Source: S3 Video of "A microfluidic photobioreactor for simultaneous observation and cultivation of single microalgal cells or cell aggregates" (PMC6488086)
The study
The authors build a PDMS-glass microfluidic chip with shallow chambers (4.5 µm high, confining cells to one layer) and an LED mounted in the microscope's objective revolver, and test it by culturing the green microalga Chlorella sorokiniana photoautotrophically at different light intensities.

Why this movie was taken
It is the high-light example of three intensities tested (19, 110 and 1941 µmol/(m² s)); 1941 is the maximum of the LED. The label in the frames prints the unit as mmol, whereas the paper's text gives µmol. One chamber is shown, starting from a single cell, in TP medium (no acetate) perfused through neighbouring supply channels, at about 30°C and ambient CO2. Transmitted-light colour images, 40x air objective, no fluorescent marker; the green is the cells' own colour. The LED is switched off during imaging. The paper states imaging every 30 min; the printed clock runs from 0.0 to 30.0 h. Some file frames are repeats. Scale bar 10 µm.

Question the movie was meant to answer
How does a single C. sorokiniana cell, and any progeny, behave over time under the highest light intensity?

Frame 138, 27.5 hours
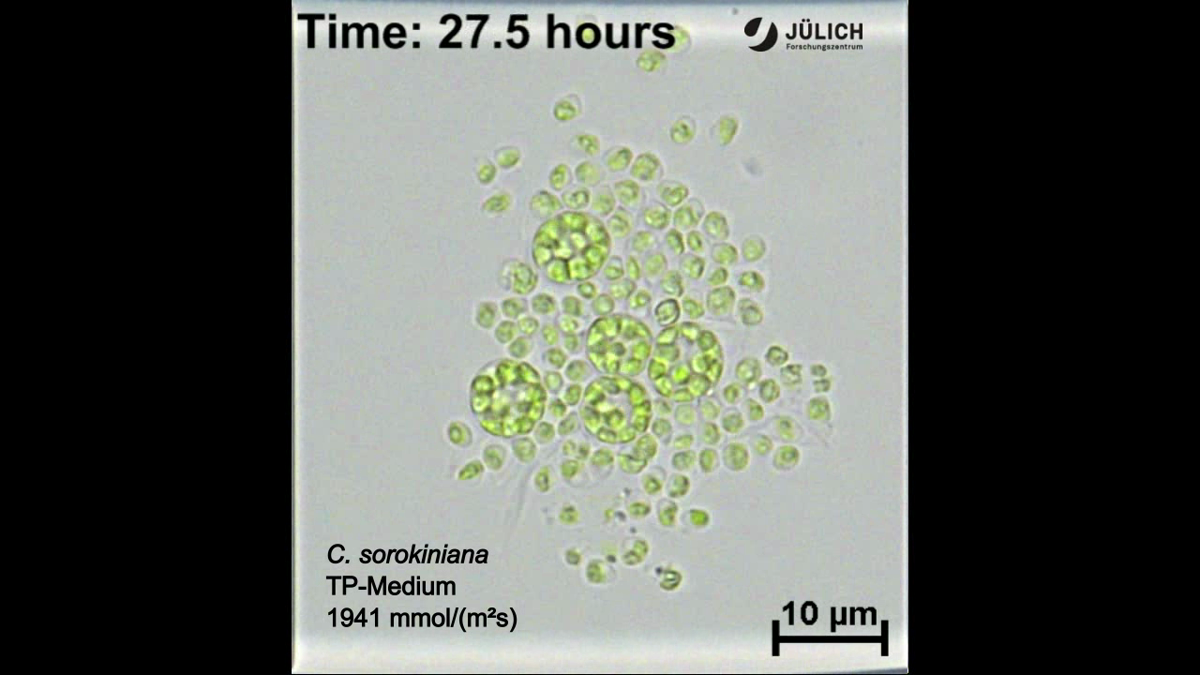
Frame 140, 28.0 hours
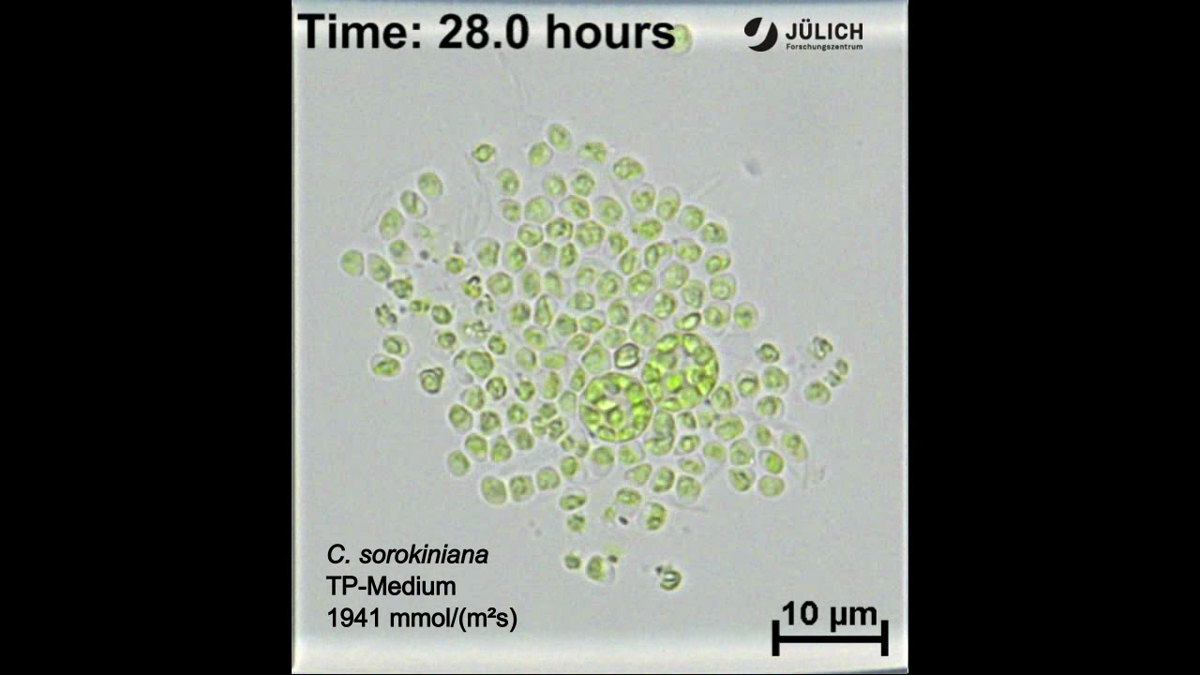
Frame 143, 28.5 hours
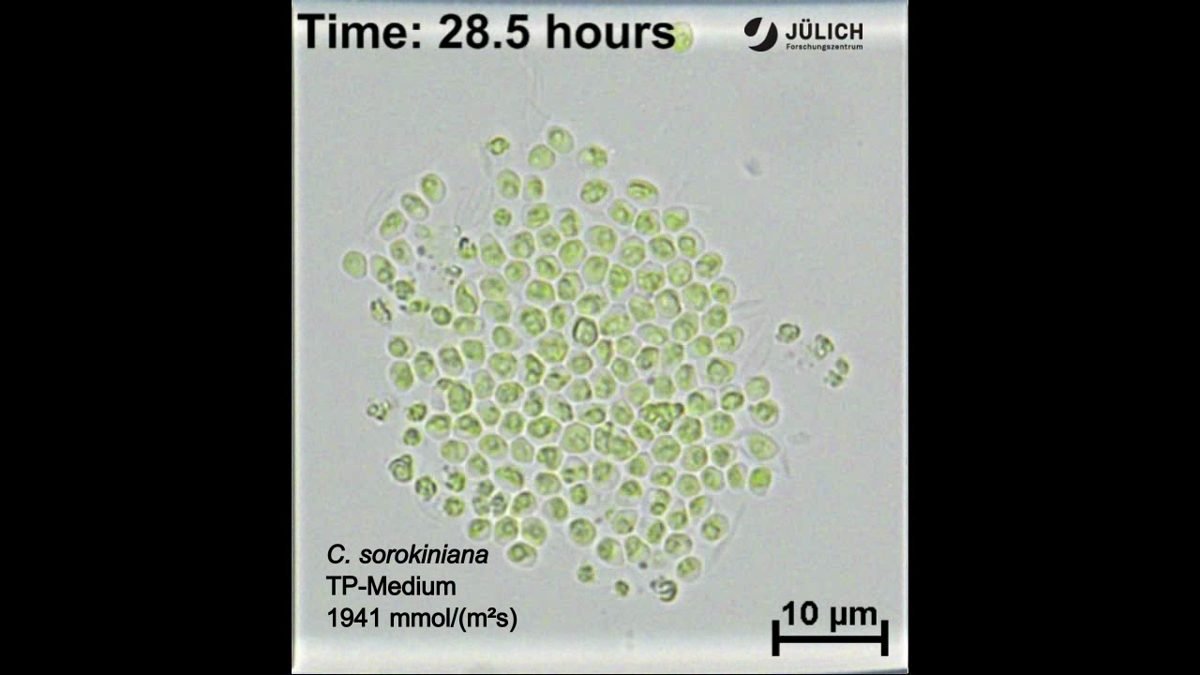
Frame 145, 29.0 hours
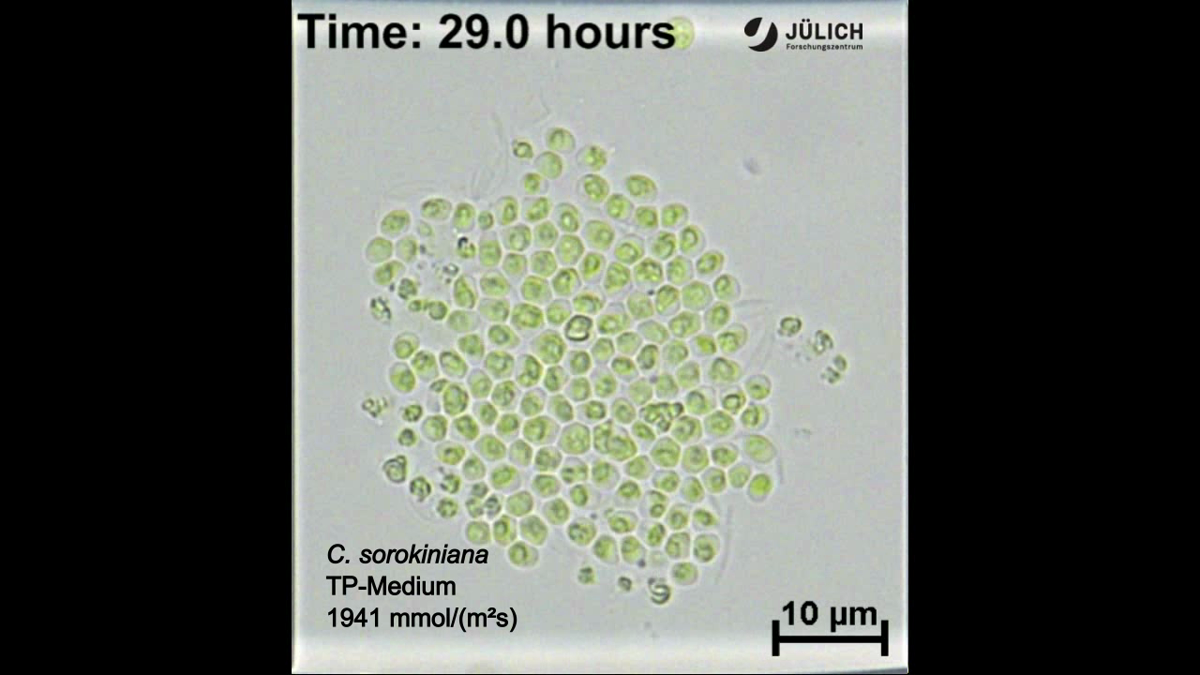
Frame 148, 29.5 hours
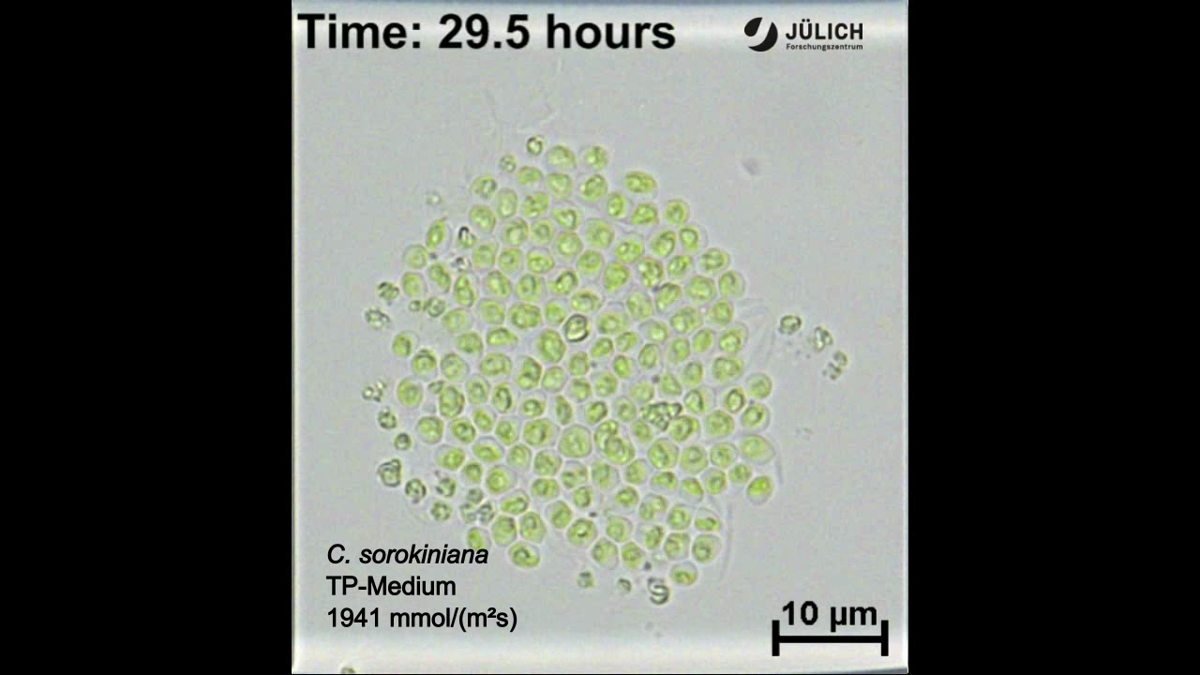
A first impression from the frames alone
Small, dark, granular bodies appear after the second hatching and sit in local groups, as if some clutches were affected more than others. Seen: after the first hatching all 16 daughters look intact and grow. From 27.5 h a minority of the next generation is small, granular and not growing, concentrated in a detached right group, along the left rim and at the bottom, while most interior cells stay green. The right group appears where the early-hatching lower flank mother released its cells and later loses green. The left group lies near late-splitting rim mothers. Inference: if the groups follow clutches, the cause may lie in the mother (too many divisions, incomplete organelle or nuclear inheritance, abrupt opening) rather than a light dose shared by all. Sorting of damaged bodies to the edge by flow or growth is the main alternative.

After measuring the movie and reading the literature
Failing algal daughters end up at the rim
In one colony under very strong light, about 20 of 155 second-generation daughters were small, granular and poor in green 30 hours into the film, and 17 of those 20 lay at the edge; the film cannot show whether they came from particular mothers, and in one patch the green cells moved away and left the damaged ones behind.

What could not be tested comes first. No daughter could be assigned to its mother, no other movie reaches a second hatching, and there is no viability dye. Clutch effect, light as cause and death itself are therefore not shown here.

In this colony one Chlorella cell gives 16 daughters, all of which stay green and grow. When those hatch, between about 26.5 and 28.5 h, most new cells grow and a minority do not. At 30 h, 20 of 155 detected bodies are low in green; by eye the number is nearer 25-28. They are smaller and granular. Seventeen lie among 40 rim bodies, three among 115 inside, and they neighbour one another along the rim more than chance predicts (p=0.010, one colony). All 13 tracked bodies that ended low-green had lost green since 28.5 h, and five of them began near living values. Because they were picked by their end state this contrast is partly built in, but it suggests that some decline happens after release.

The clutch inference cannot be judged. While mothers burst, matching of bodies between images is 0.20 and 0.31, against 0.17 and 0.19 for rotated controls; once hatching is over it is 0.76-0.82. The detached right group is the strongest case, yet at 28.0 h five green bodies shared its strip with three low-green ones, and at 28.5 h only three low-green bodies remained. Individual tracks are unreliable in that interval, so the withdrawal of green cells is inferred from the emptied strip. It was seen in one patch only. At the upper left, living cells lie outside damaged ones at 28.0-28.5 h, so dead cells are not simply expelled to the edge. A maternal contribution is weakened by the mixed patches but not refuted, because the rim clustering remains.

Nor can dose or generation be blamed from these movies: zero of 16 first-generation daughters, and zero of 8 at 110 µmol, are both compatible with the later rate (p=0.22 and 0.60).

The source paper describes next-generation cells that stop growing and bleach at this intensity and tentatively names photoinhibition (Fig 4A,B). Its Fig 3C shows these very bodies without comment. What it lacks is the count, the edge map and any test of clutches. Searches found some cell death with uneven recovery of algae in extreme light in bulk culture, but no clutch-wise death.

I judge the event real and essentially reported. Light injury of some daughters with partial sorting is the likeliest reading (about 60%); a maternal effect is a lead (about 12-20%) that needs imaging every minute or two through hatching.

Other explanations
1. Mother-linked (clutch) defect, the first reader's idea: about 20%. For: residual clustering along the rim; right and bottom groups arise near recently opened mothers. Against: the right and left patches are mixed with green cells. Decisive test not possible: nearest-neighbour matching within 8 px gives 0.20 (27.5-28.0 h) and 0.31 (28.0-28.5 h) against rotated nulls of 0.17 and 0.19; the same method gives 0.76-0.82 after 28.5 h, so it works where motion is small.
2. Mechanical injury at release (mothers about 6.7 µm wide by eye, chamber 4.5 µm high): about 10%. For: some bodies are already broken with dark particles within 30 min. Against: continued loss of green in others; all 16 first-generation daughters intact, though that is only one mother.
3. Infection (Vampirovibrio-like bacteria as in S4): about 4%. Against: no attached rods seen; authors say the contamination was absent from the relevant growth experiments. The tiny dark dots are not identified.
4. Imaging artefact: about 1%; persistence and sharp neighbours argue against.
5. Other local cause (waste from dying neighbours, edge exposure): about 5%, untested.

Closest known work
Nearest, opened: PMC6488086 (the source): same phenotype, strain, light and this very colony in Fig 3C. Left as new: only the count (20/155), the rim grouping and one patch where green cells withdrew.
PMC7728646 (opened by passages): Chlamydomonas moved from 100 to 3000 µmol m-2 s-1; fall in OD read as death of some cells, then regrowth, with variable success among cultures. Differs: bulk culture, other alga, no lineage or position.
PMC8232753 (opened by passages): Parachlorella daughters per mother rise with light. Differs: no daughter death in the passages read, light up to 500 µmol.
PMC5289587 (opened by passages): autospore patterns under toxicants; no division abnormalities found under toxicant exposure. Differs: no light stress or clutch-wise death.
PMC11294638 (abstract only): C. sorokiniana autospores fail to become daughters without calcium.
PMC13461607 (abstract only): C. sorokiniana grown fast in extreme light with extra CO2; against light being enough by itself to kill.

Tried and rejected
First peak-finding over-split cells (194 peaks at frame 150) and was replaced. Automatic scale-bar reading merged with the black margin. Radial drift 28.5-30 h: median outward shift 9.6 px in bodies that lost green, 5.9 px in others, confounded by starting radius, so not used as proof of sorting. Assigning bodies to mothers by nearest-neighbour linking barely exceeded rotated nulls. Comparing incidence between generations or light levels was underpowered. The colour contrast in a check is selected on the end value; a version selected on the start value was not run. Nine literature searches on autospore death, high light and lineage found no clutch-wise death report; weak evidence of absence.

